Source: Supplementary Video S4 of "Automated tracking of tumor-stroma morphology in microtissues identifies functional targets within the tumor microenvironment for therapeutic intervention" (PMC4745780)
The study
The authors grow human prostate cancer cells together with cancer-associated fibroblasts (CAFs) in small 3D gels of extracellular matrix, film them live for up to weeks, and build automated image analysis to measure growth, movement and shape of both cell types.

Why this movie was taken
It illustrates the motion-analysis step of the pipeline. GFP-labelled PF179T CAFs are co-cultured with LNCaP tumour cells and filmed on an Incucyte FLR. Left panel: green fluorescence of the CAFs; the tumour cells are not shown in this channel. Right panel: the same field as a computed map of local movement between successive frames (dense optical flow, Farnebäck algorithm), with background masked; colour gives relative speed, from blue (slow) to red (fast). It is not a second fluorescent marker. No drug is mentioned. The methods give one image per hour, and such co-cultures were followed for about 14 days, but no clock or scale bar is visible. Which matrix was used (Matrigel, collagen or a mixture) is not stated.

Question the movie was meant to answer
Where and how fast do the fibroblasts move, and do their movement and shape change over the culture period?

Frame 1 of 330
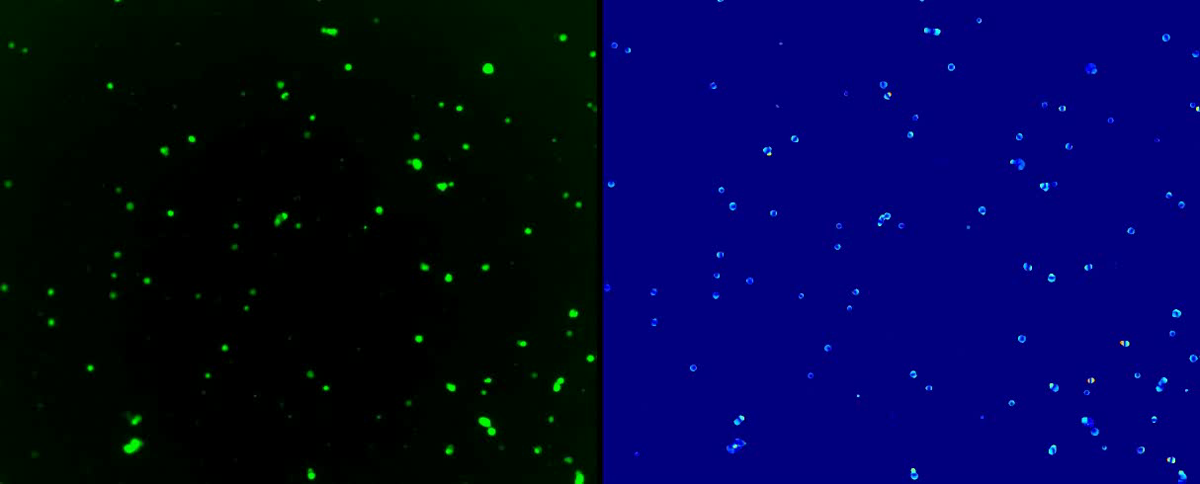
Cancer-associated fibroblasts have just been dispersed as single cells through a 3D matrix gel and have not yet taken on their working shape. Nearly every GFP-labelled cell is a compact, rounded body with no resolvable protrusion, as expected of cells detached for seeding whose integrin adhesions and actin cables are not yet rebuilt. Most sit apart from one another. The few larger, lobed bodies are probably cells that stayed together or landed touching, and fainter ones may lie out of focus or express less GFP. LNCaP tumour cells share the gel but are unseen here.

In other 3D cultures, fibroblasts grip matrix fibres through integrins, extend actin-driven protrusions, and pull with myosin, which moves the cell and remodels the gel. They also exchange growth factors, chemokines and matrix signals with tumour cells, and often gather around them. The experiment asks when and where these fibroblasts become motile, and how shape changes with speed.

For now the motion map shows mostly slow signal in thin rims around the cells, with a few faster spots. Rims arise partly because a uniformly bright cell reveals displacement only at its edge, so slight settling or gel drift could explain them as well as early membrane activity; directed migration cannot be inferred yet.

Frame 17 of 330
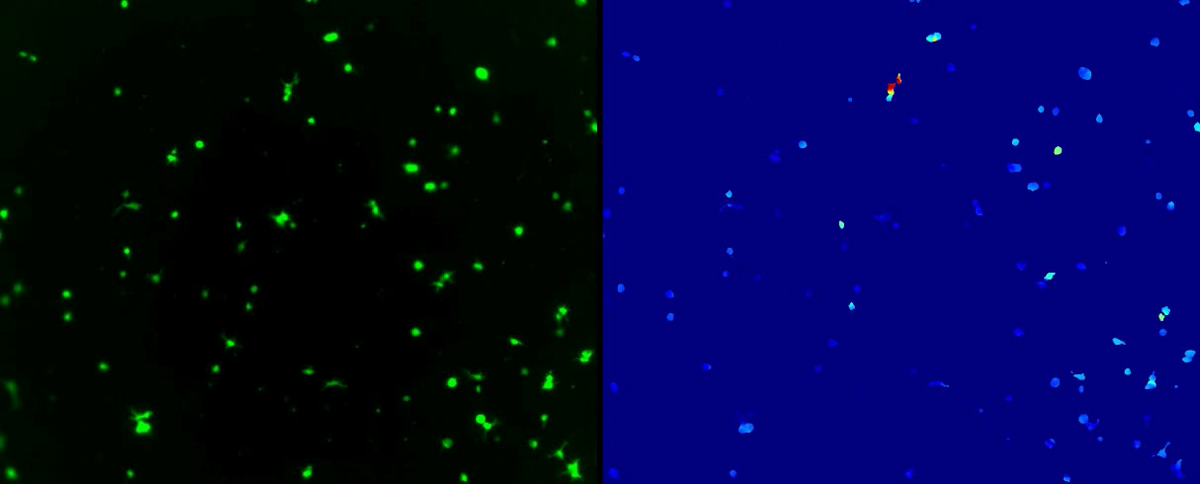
The fibroblasts are now gripping the matrix and switching from rounded to spread, but each on its own schedule. The first thin protrusions appear around frames 9-12, and by frame 17 a minority of cells are spindle-shaped or branched, probably through new integrin adhesions and actin polymerisation, while many neighbours remain round. At one image per hour, this lag of roughly half a day would fit recovery from detachment. The fastest motion now lies on a newly branched cell, so shape change registers as speed even without net migration.

Near the lower left, two bodies become bridged and draw together as processes sprout, suggesting adhesion and myosin-driven pulling.

Even round cells drift inward from the sides, beginning before protrusions are visible. Such coordinated displacement implies they are carried by a compacting or settling gel; CAF traction may add to it later. The brief fast signal across the left-hand cells at frame 4 likewise reads as gel shift rather than migration.

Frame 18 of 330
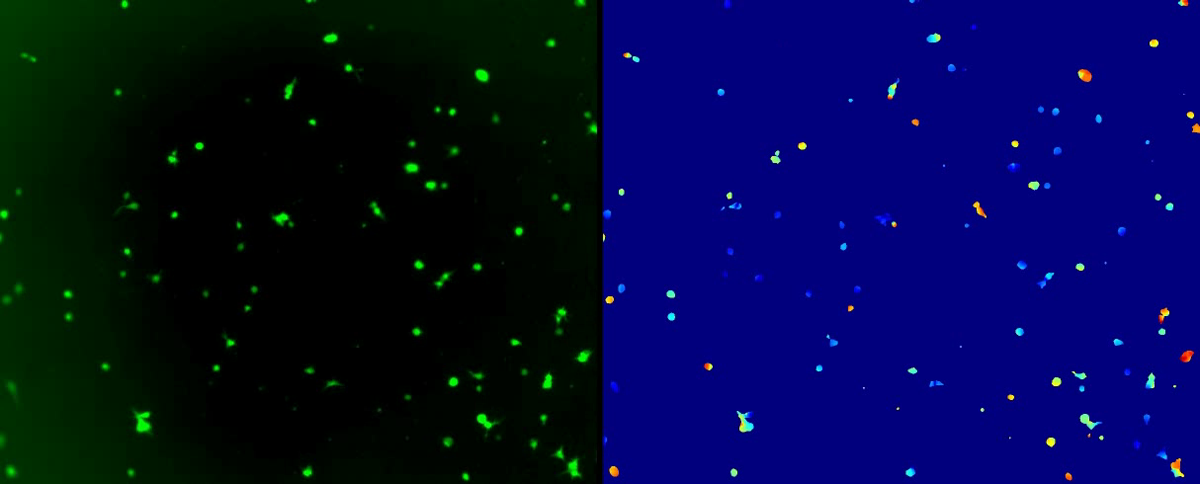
The fibroblasts are mostly testing the matrix in place: they extend and withdraw processes within a single frame step, and most cell bodies hardly move. The branched cell near the top that was fastest last frame has drawn its forked arms into a compact spindle. A small spindle cell left of centre has rounded up, and a star-shaped neighbour has shortened one arm while its body stays put. Another cell near the top now shows a thin process. Such reversals suggest that young adhesions often fail to hold against actomyosin pulling, so spreading is not yet a one-way switch. The bridged pair at lower left stays joined and looks slightly more compact.

The same step brings an abrupt rise in background fluorescence without new GFP in the cells, probably because the plate was taken out and fed with fresh, fluorescent medium; this laboratory's related 3D cultures are fed every second day (PMC4014501). Handling could therefore have helped trigger some retractions, and more than an hour may have passed.

The widespread faster motion signal is not a burst of migration, since shared displacement is well under a pixel. It probably reflects rescaling of relative speeds after the previous outlier, plus the brighter background, which can mislead optical flow.

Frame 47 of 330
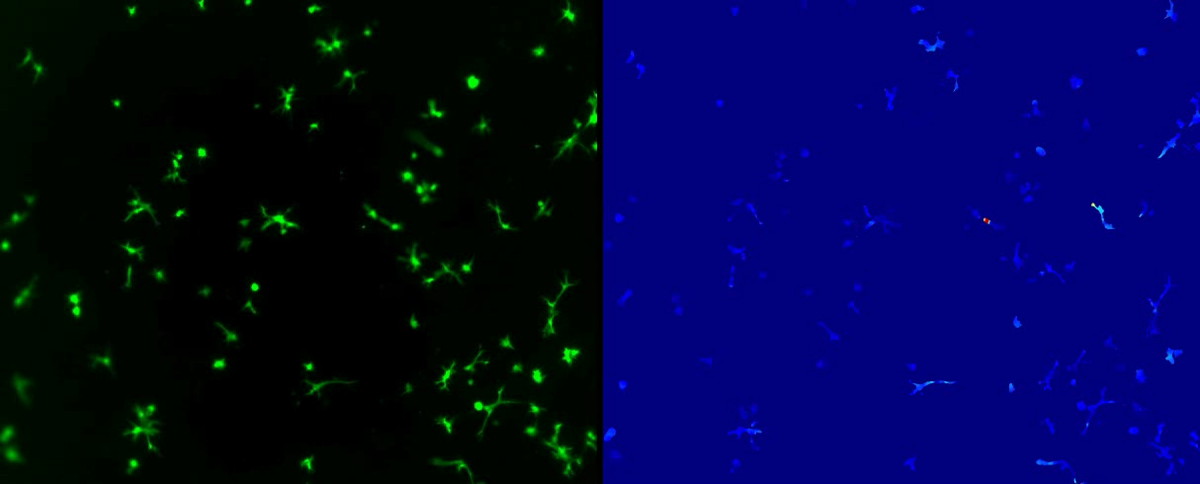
The fibroblasts have now largely committed to a spread, branched state, and they do it mostly in place. Arms that were previously withdrawn now tend to persist and lengthen from frames 28-37 onward: the central star-shaped cell keeps several arms, and one below it extends a long, thin process. Adhesions are probably maturing enough to bear actomyosin tension. Spreading remains uneven, as some cells are still round. The lower-left pair stays compact until about frame 33, then sends out arms all round, so its earlier drawing together did not fuse it into a quiet cluster.

Cells near the edges, including a still-round one near the upper left, continue to shift slowly inward, which fits gel compaction. Traction from the newly spread cells may now contribute, though this is unproven.

The mostly slow motion map does not show that the cells have stopped: a tiny outlier probably dominates the relative scale. The higher signal that remains lies mainly on elongated cells and their processes, consistent with remodelling rather than travel.

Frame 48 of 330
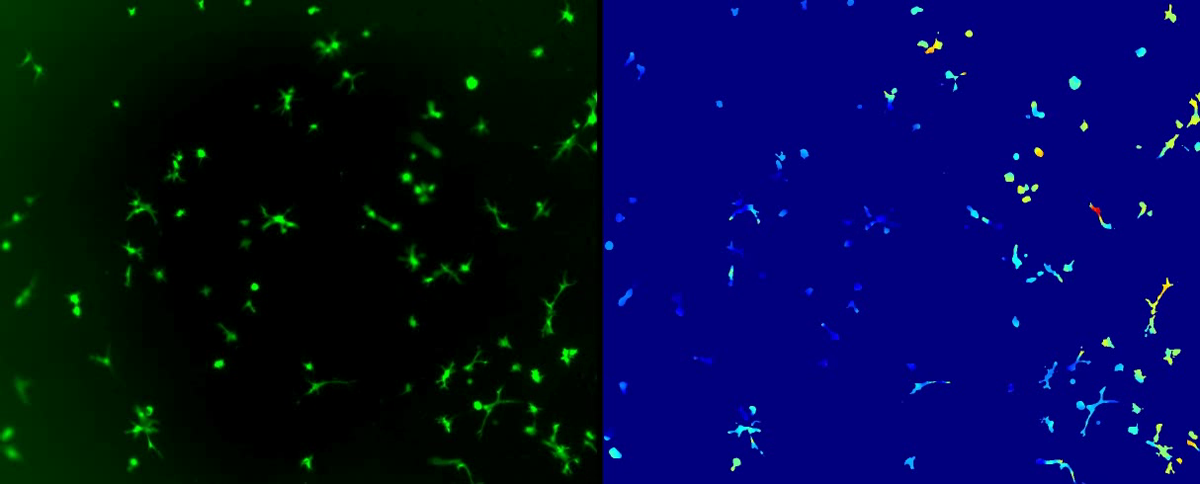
The fibroblasts keep probing the matrix over this single step, with almost no net travel. A rounded cell left of centre puts out a fine downward process, and the upper body of the bright pair at lower left of centre gains short spikes on one side, so late starters are still joining. These are probably first actin-driven protrusions whose adhesions may or may not hold. Established branched cells keep their arms, changing only slightly at the tips.

The motion map brightens because the previous outlier has gone, which supports rescaling rather than sudden acceleration. Its pattern is still useful: signal rises toward the right, where round and branched cells alike shift inward by roughly a sixth of a rounded cell's width while cells on the left stay still. Stage drift would move both sides equally, and unlabelled material in the companion phase-contrast recording of this culture shifts the same way, so the cells are carried by a compacting gel. The background jumps again at this step, probably a second feeding, so handling may have released or stressed the gel. The fastest signal, on the bent cell right of centre, more likely reflects remodelling of its upper arm.

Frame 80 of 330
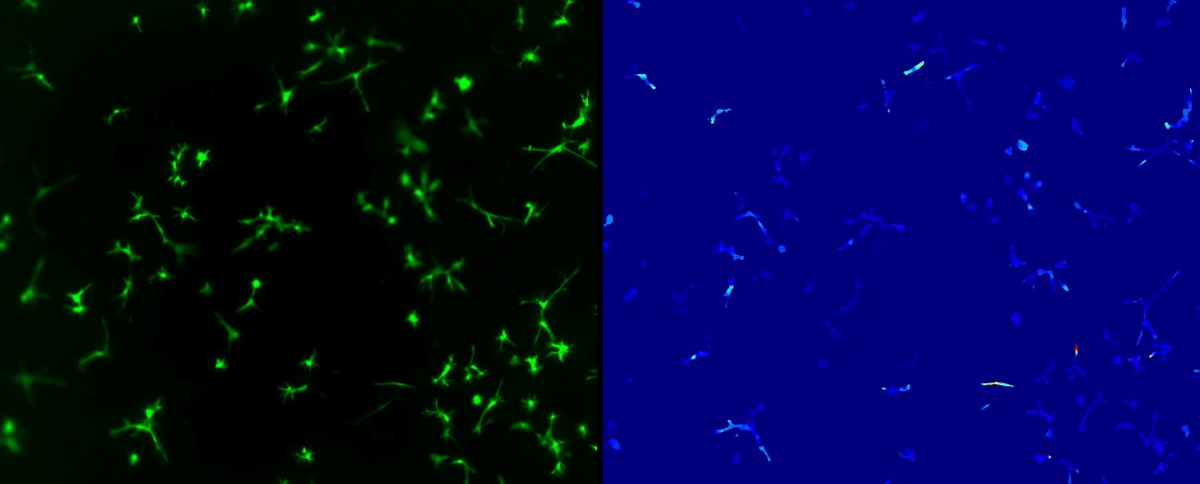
The fibroblasts have moved from tentative branching to longer arms and clearer axes, still mostly in place. An isolated round cell toward the upper left sprouts short spikes around frames 59-64, then favours one longer process by frame 69. The lower-left pair similarly replaces its crown of spikes with a few long arms from about frame 59. Probably adhesions that resist myosin pull are reinforced while competing protrusions withdraw. This remains reversible: the bent cell toward the lower left lengthens its lower arm while its thin upper arm fades around frames 61-69, yet that upper arm is plain and continuous again by frame 80.

Some cells now travel too: a long-armed cell near the bottom centre shortens its arm and ends farther left, more than its neighbours shift.

Cells on the right still creep inward, but two left-edge cells, one round, slide outward, so uniform compaction is too simple; local traction may contribute. The map's fastest signal falls on a faint straight process near the bottom, first clear at about frame 69, and on small process tips, with no general acceleration.

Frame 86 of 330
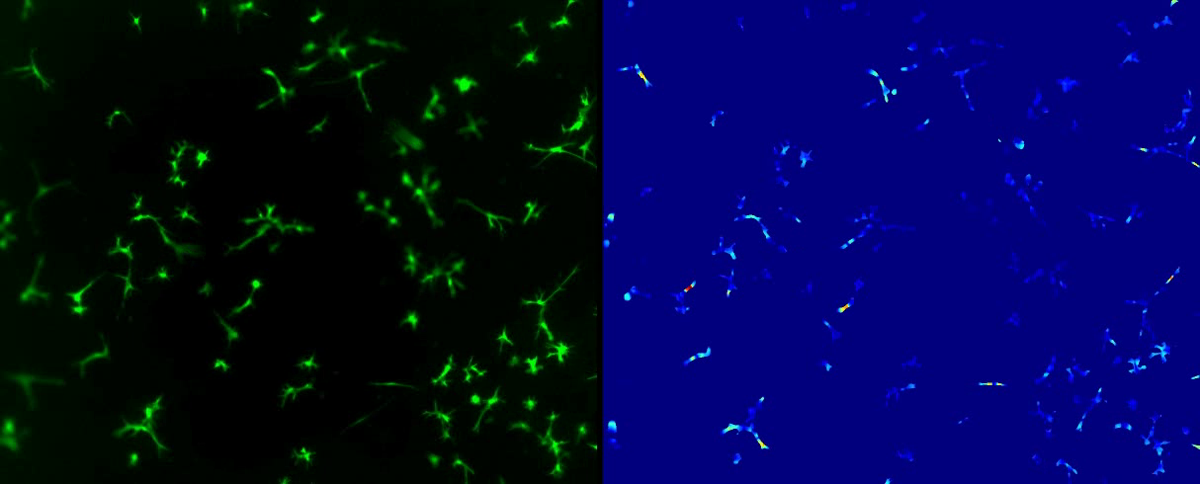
The fibroblasts keep remodelling individual arms while most bodies stay anchored. Over about six hours, the bent cell toward the lower left withdraws its upper arm into a shorter hooked shape, a neighbour above it extends an arm up and to the right, and the round-bodied cell below centre lengthens its tail. A forked cell near the top thickens and bends, losing its thin side process. Probably actin-driven extension and myosin-driven retraction are balanced locally, so each arm depends on how well its own adhesions hold. The long-armed cells at lower right barely change, which suggests firmer attachment.

The cells do not round up at frames 81 and 85: these are focus shifts, with every arm back one frame later. They do show that the culture has depth, since a faint cell right of the top centre resolves into a sharp spindle in those frames, supporting the earlier guess about faint cells. The brighter motion map now, as at frame 82, follows a refocus and is weak evidence for faster movement.

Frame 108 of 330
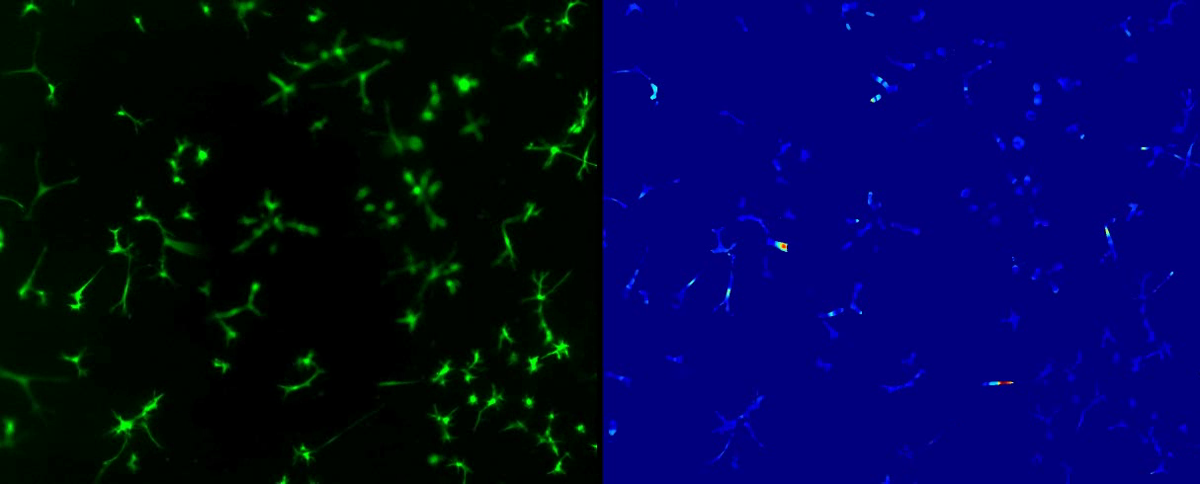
The fibroblasts are now redirecting their polarity and reaching one another, still with most bodies anchored. Right of centre, a forked cell lengthens its downward arm by frame 90, and by frame 97 a process bridges the gap to its upper-right neighbour. By frame 104 it has withdrawn the old arm pointing away, and by 108 its body has bent and elongated along the remaining arms. Probably the new adhesions, or the contact itself, hold while myosin pulls the unsupported arm in. The round-bodied cell below centre likewise appears to join its lower neighbour, although overlap in depth cannot be excluded.

Near the top, one rounded fibroblast loses almost all its GFP in a single step at frame 106, leaving a dim outline while touching neighbours stay bright. Focus loss would spread its signal, not erase it, so the membrane probably ruptured and the cell died.

Left-side cells lengthen single arms, and the hooked cell at lower left moves outward as it becomes a small star, so some travel accompanies remodelling. The long-armed cell at right, which earlier looked firmly attached, does grow new upper branches.

The motion map's recurrent maximum lies on a faint, straight structure that barely shifts, so it is poor evidence of migration. Frames 93 and 102 are focus losses.

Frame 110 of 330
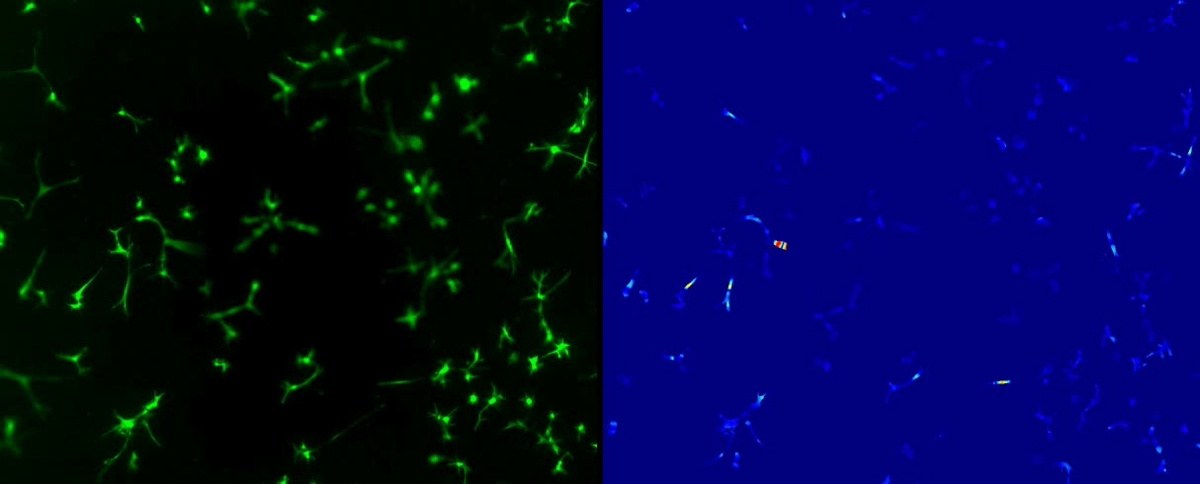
Over these two frames, about two hours, the fibroblasts hold their architecture. The branched cells at lower right keep the same arms and links, as do the bent cell above them and the star-shaped cells at lower left, so their adhesions are probably balancing actomyosin pull. Only fine tips change: one small star cell at lower right redirects its upper arm, and the cell near the upper left draws its lower body into a tighter shape with a short point.

The apparent rounding at frame 109 is a focus shift, reversed at 110, but it reveals depth. While cells toward the left and lower right blur, those right of the upper centre sharpen, and the broad, hazy arm of the arched cell left of centre resolves into a thin process. The fibroblasts therefore occupy different levels, and some cells that look rounded in the usual plane are simply out of focus, so earlier impressions of persistent rounding need caution. The map's peak on that arm is probably focus-driven rather than fast protrusion.

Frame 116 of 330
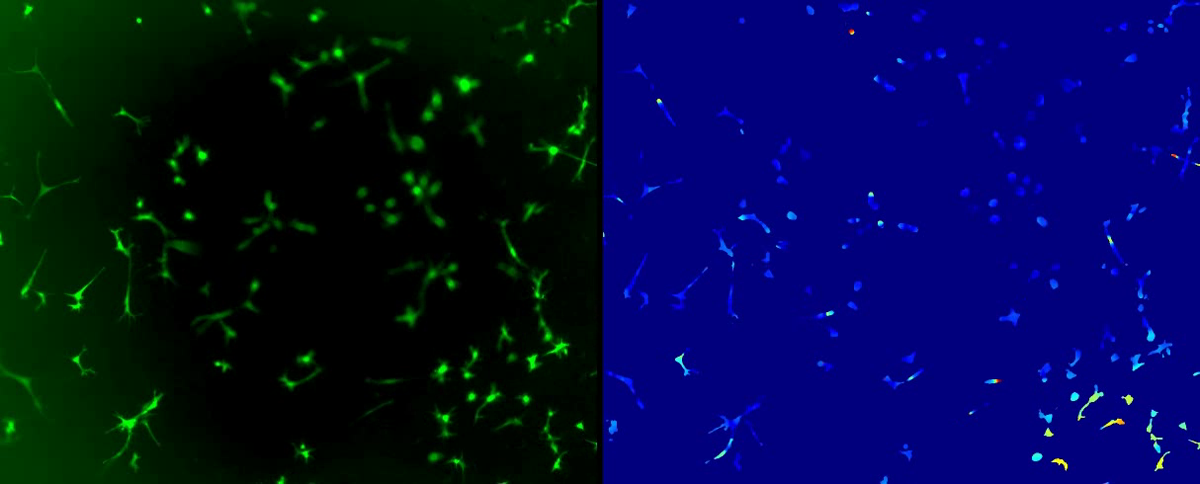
One fibroblast near the upper left now shows a clear sequence of shape change leading to movement. At frame 110 it is a compact body with a faint tail pointing inward from the left edge. The tail sharpens and lengthens by 112, the body draws out into a spindle by 113, and by 116 its thickest part lies farther along that axis, still trailing a strand toward the three-armed cell behind it. Probably the front adhesions held while actomyosin pulled the body forward. The motion map peaks on this cell at 113, partly through refocusing, but the new shape and position persist.

The small star cell at lower left swings its arms to a new axis, and the H-shaped cell beside the arch slims. The three-armed cell at left holds still, so turnover remains local.

The fast signal across the lower-right cluster at 116 is not a migration burst: those cells keep their arrangement and shift together, up and inward, by about a quarter of a rounded cell's width, while left-side cells shift slightly the other way. They are probably carried by converging gel. The background jumps again at this step, so plate handling or feeding may have set it off.

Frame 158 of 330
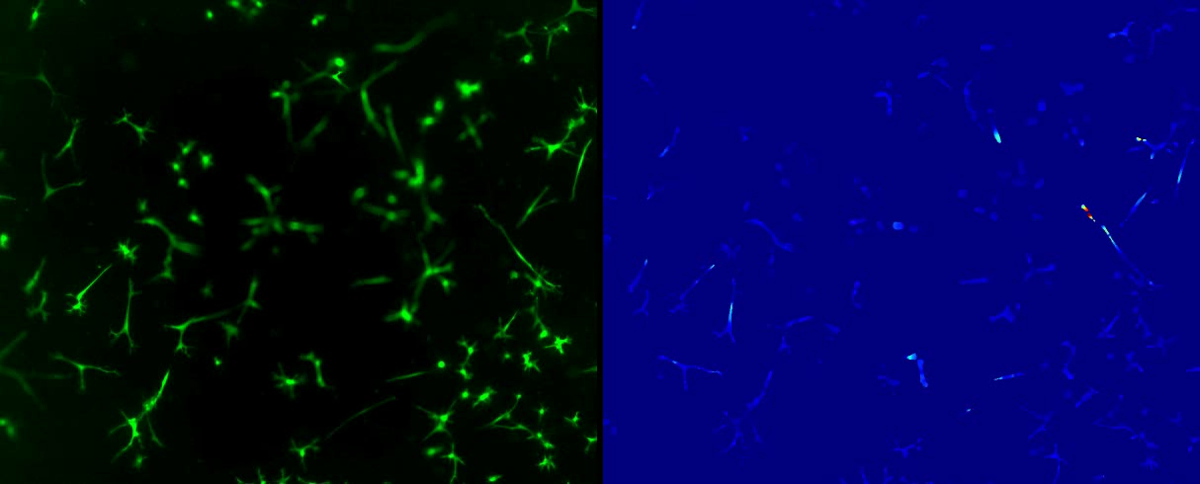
The fibroblasts are lengthening and repeatedly making and losing apparent contacts. At left, one cell's arm reaches toward a small star-shaped neighbour over frames 116-137, yet by 158 a gap has reopened. The star has also lost its visible link with the forked cell below, which thins by 144, so neither link held. By contrast, the spindle left of centre joins its right-hand neighbour by about 137, and that bridge persists while its free end forks downward. Links probably last where adhesions resist actomyosin tension, although overlap in depth could mimic contact.

The upper-left traveller nears the three-armed cell below, then reorganises: a new upward arm appears at 148-150, the strand trailing to the cell behind is gone by about 152, and by 158 it has lower arms on both sides, one faint. Two bodies in the arched group below centre separate into a star and a bent rod.

Some cells are lost. A bright rounded cell right of centre fades to a ghost in one step at 121, and another at lower right does so around 142-144, while neighbours stay bright, suggesting membrane rupture and death.

The motion peak at 158 lies on a long spindle at right whose upper tip has advanced since 144, consistent with local extension; slowing elsewhere cannot be inferred.

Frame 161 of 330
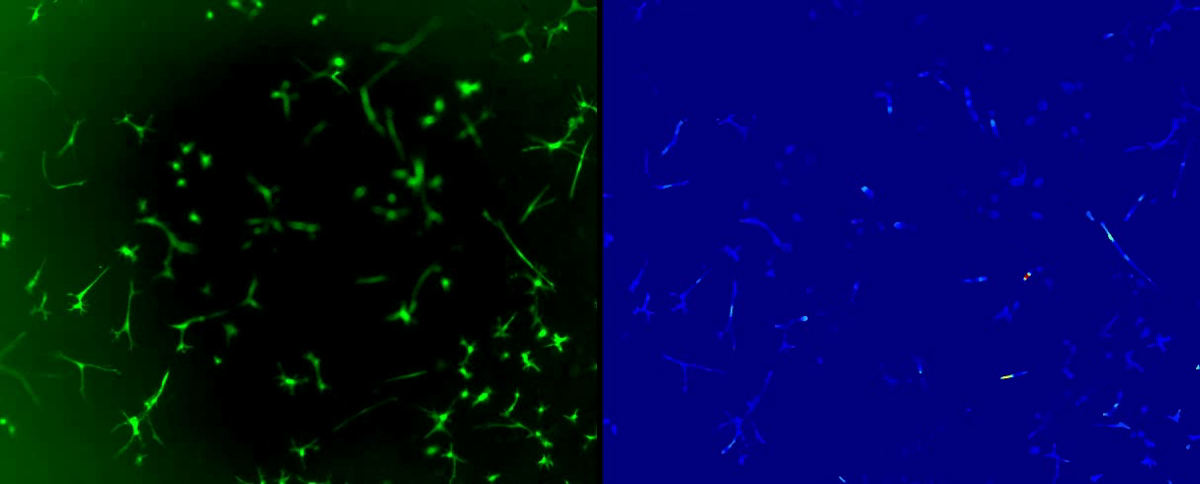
Over about three hours most fibroblasts keep their anchorage, and changes are confined to single arms. The branched cell toward the upper left gains an upward process at its inner end, absent at frame 158, clear at 160 and still present at 161, so actin-driven extension continues cell by cell.

The three-armed cell at left seems to lose its short outer stub: by frame 160 its angular corner has become a smooth bend between its two long arms, and it stays so at 161. Adhesions of the stub may have released, letting tension in the remaining arms straighten the corner. However, the change begins exactly with the refocusing at 159, so the stub may simply have left the sampled depth.

Frame 159 is a focus shift, but it shows that several compact bodies at left of centre bear fine spikes, and that the thick arms of the arched cell are really slender. Roundness there partly reflects depth.

At 161 the background jumps, most strongly at left, probably another feeding of the culture, and dim arms fade around the central cells and the forked cell right of centre. The motion peak beside that forked cell is therefore weak evidence of retraction.

